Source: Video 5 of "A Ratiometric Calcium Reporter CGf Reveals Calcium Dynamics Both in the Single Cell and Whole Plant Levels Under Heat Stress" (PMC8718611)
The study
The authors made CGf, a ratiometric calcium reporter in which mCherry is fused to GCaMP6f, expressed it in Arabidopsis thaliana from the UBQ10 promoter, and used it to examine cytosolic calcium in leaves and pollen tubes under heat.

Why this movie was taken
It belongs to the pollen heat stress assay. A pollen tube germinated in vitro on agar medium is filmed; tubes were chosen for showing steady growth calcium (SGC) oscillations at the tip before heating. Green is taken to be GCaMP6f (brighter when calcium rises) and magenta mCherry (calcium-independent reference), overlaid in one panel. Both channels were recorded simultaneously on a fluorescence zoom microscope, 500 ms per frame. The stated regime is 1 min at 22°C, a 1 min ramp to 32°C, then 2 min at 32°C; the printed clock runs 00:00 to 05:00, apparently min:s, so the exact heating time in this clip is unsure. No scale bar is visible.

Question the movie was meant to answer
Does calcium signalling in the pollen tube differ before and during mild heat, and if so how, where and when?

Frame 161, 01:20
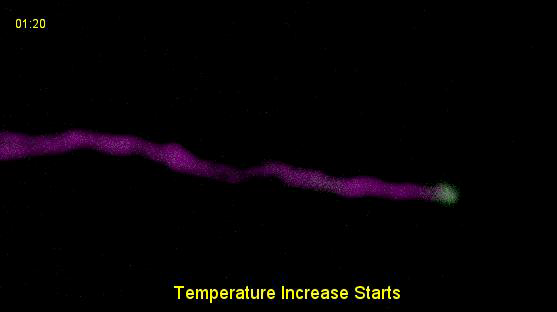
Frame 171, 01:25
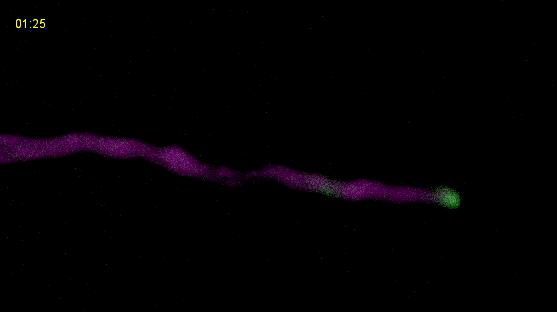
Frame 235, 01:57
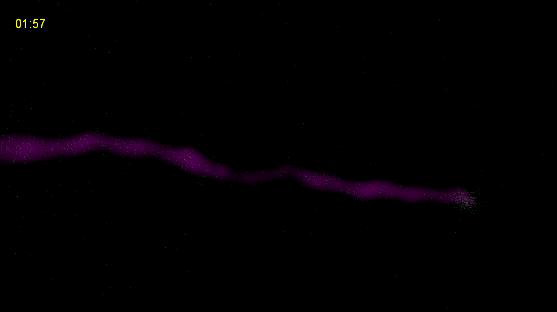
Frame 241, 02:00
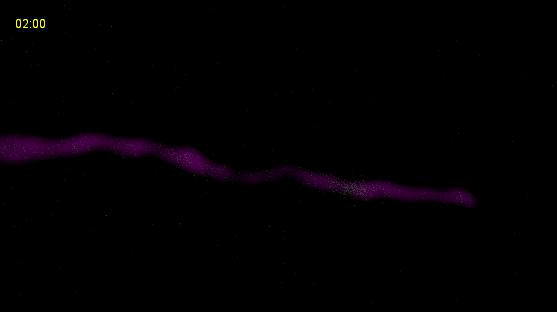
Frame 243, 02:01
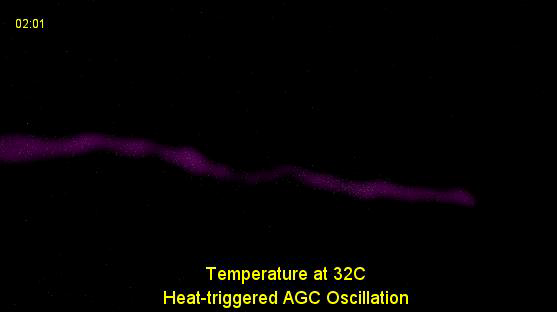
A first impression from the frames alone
Tip calcium switches within seconds from a sustained ripple to isolated bursts, close to when growth stops and before the nominal 32°C. Seen: apical GCaMP6f ripples every 4-7 s without falling to shank level before heating, holds a high plateau at about 01:25-01:38, then collapses and is mostly off from 01:40 apart from short bursts. Net elongation stops around 01:45-01:50. Inference: the change looks like a threshold between two modes rather than a gradual shift with temperature, and on an even ramp it falls several degrees short of 32°C. The calcium collapse seems slightly earlier than the last resolved growth, so loss of the sustained gradient may lead to arrest. Timing is limited by the small tip advance and by the shift of the whole tube. Known: unheated Arabidopsis tubes also spike after arrest, so heat is not proven as the cause.

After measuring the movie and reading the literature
Warming pollen tube: calcium pattern flips, growth stops
In one pollen tube warmed under the microscope, the steady calcium glow at the tip broke into separate bursts about 38 seconds into the heating ramp and growth stopped at about the same time, a change the source paper already plots.

Not tested here: sham heating, specimen temperature and replicates. What follows describes one tube.

A growing Arabidopsis pollen tube keeps calcium high at its tip. The first reader saw this change, late in a heating ramp, from a continuous ripple to separate bursts near the time growth ended.

The change is real. Before heating the tip ratio never fell below 0.89. Between 97 and 100 s it fell from 2.50 to 0.32, and change-point analysis of the ramp period puts the break at 99 s. Magenta rose as green collapsed, sharpness stayed flat and no tip pixel was saturated, so focus, bleaching and clipping do not explain it.

Two results go against the first reader's account. The switch was not single: soon after the ramp label the ratio fell to 0.27, recovered, and fell again at 72 s, and the best single break on the whole trace is 63 s. The high plateau is high only in ratio; raw green was below its pre-heat level.

Most of the apparent tip advance is the entire tube sliding about 22 pixels. Registered growth is 9.6 px/min before heating, 9.2 to 98 s, and 0.4 from 98 to 120 s. Nine fits place arrest at 102-114 s, with limits of 96-118 s, and a tip step at 98-100 s may partly reflect brightness. Which came first is not settled. The brief early calcium losses did not visibly stop growth.

A temperature threshold is not shown. Of two heated tubes, one switched abruptly; the other deepened its oscillations over about 20 s and went silent at 118 s. An unheated tube made a similar transition near 9 min, after its growth had slowed. Nominal temperature would be about 28°C, but the heater was a cup warmer and I found no log.

The paper contains this result. Fig. 6C and 6D appear to show this tube, and the text links the calcium change to a pause in growth. Fig. S6 compares growth before heat and after recovery, not during the ramp. Arrested-growth spikes were described without heat in 2017. I add only a registered growth trace and a time.

One lead is unprinted. After the switch, strong shank flickers fell in the tip's quiet intervals, 9 of 9, or 11 of 13 with weaker ones (within-window p = 0.005-0.023). It is post hoc, from one tube, absent before heating, and not reproduced in two unheated tubes.

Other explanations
1. Growth fails first or with calcium, and bursting follows (about 40%). For: in Video 3 growth fell from about 18 to 8 px/min over minutes before bursting near 9 min (not drift-registered). Against: here growth is still about 9 px/min to 98 s. Not settled.
2. Spontaneous transition unrelated to heat (about 12%). For: Video 3. Against: Fig. 6B control rate and coincidence with the ramp.
3. Mechanical disturbance from thermal drift (about 10%). For: drift begins at about 65 s, near the first drops. Against: the first drop begins at 63 s, slightly earlier, and drift is merely continuing at 98-100 s. Needs sham heating.
4. Focus, bleaching or display artefact (about 3%). For: whole-tube magenta steps of roughly 10-20%, one of them near 98 s. Against: tip green falls by over 80% while magenta rises.
5. Temperature dependence of GCaMP (about 2%). Against: tall bursts continue at 32°C.

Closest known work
Nearest: PMC8718611 (source; opened): same tube and transition, plotted. Left as new: a registered growth trace and a change-point time only.
PMC5853864 (Damineli et al. 2017; passages opened): unheated Arabidopsis tubes with a high calcium baseline in steady growth and large spikes (period 17.2 ± 5.0 s) on a lower baseline upon arrest. Same two modes; no heat.
PMC11591785 (RALF4; passages opened): tip calcium falls and tubes stop after a peptide. Same pairing, different trigger.
PMC5371762 (lily; abstract read; opened only for a term search with no match): calcium increase follows growth increase.
Searches 18, 19, 20, 28, 33 and 36 gave no closer heat and tip-calcium imaging paper.

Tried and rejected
Raw tip advance as growth: mostly drift. Growth speed-up during warming: gone after registration, 9.6 versus 9.2 px/min. Centreline registration after 120 s: failed. First Video 6 tracker: lost the tip, replaced. Registered growth in Video 6: unreliable (negative at 60-80 s), not used for ordering. Plateau at 85-98 s as a real calcium rise: not supported by raw green or Fig. 6D. A firm arrest time: rejected because the hinge depends on window (102-114 s) and on a brightness-linked step.

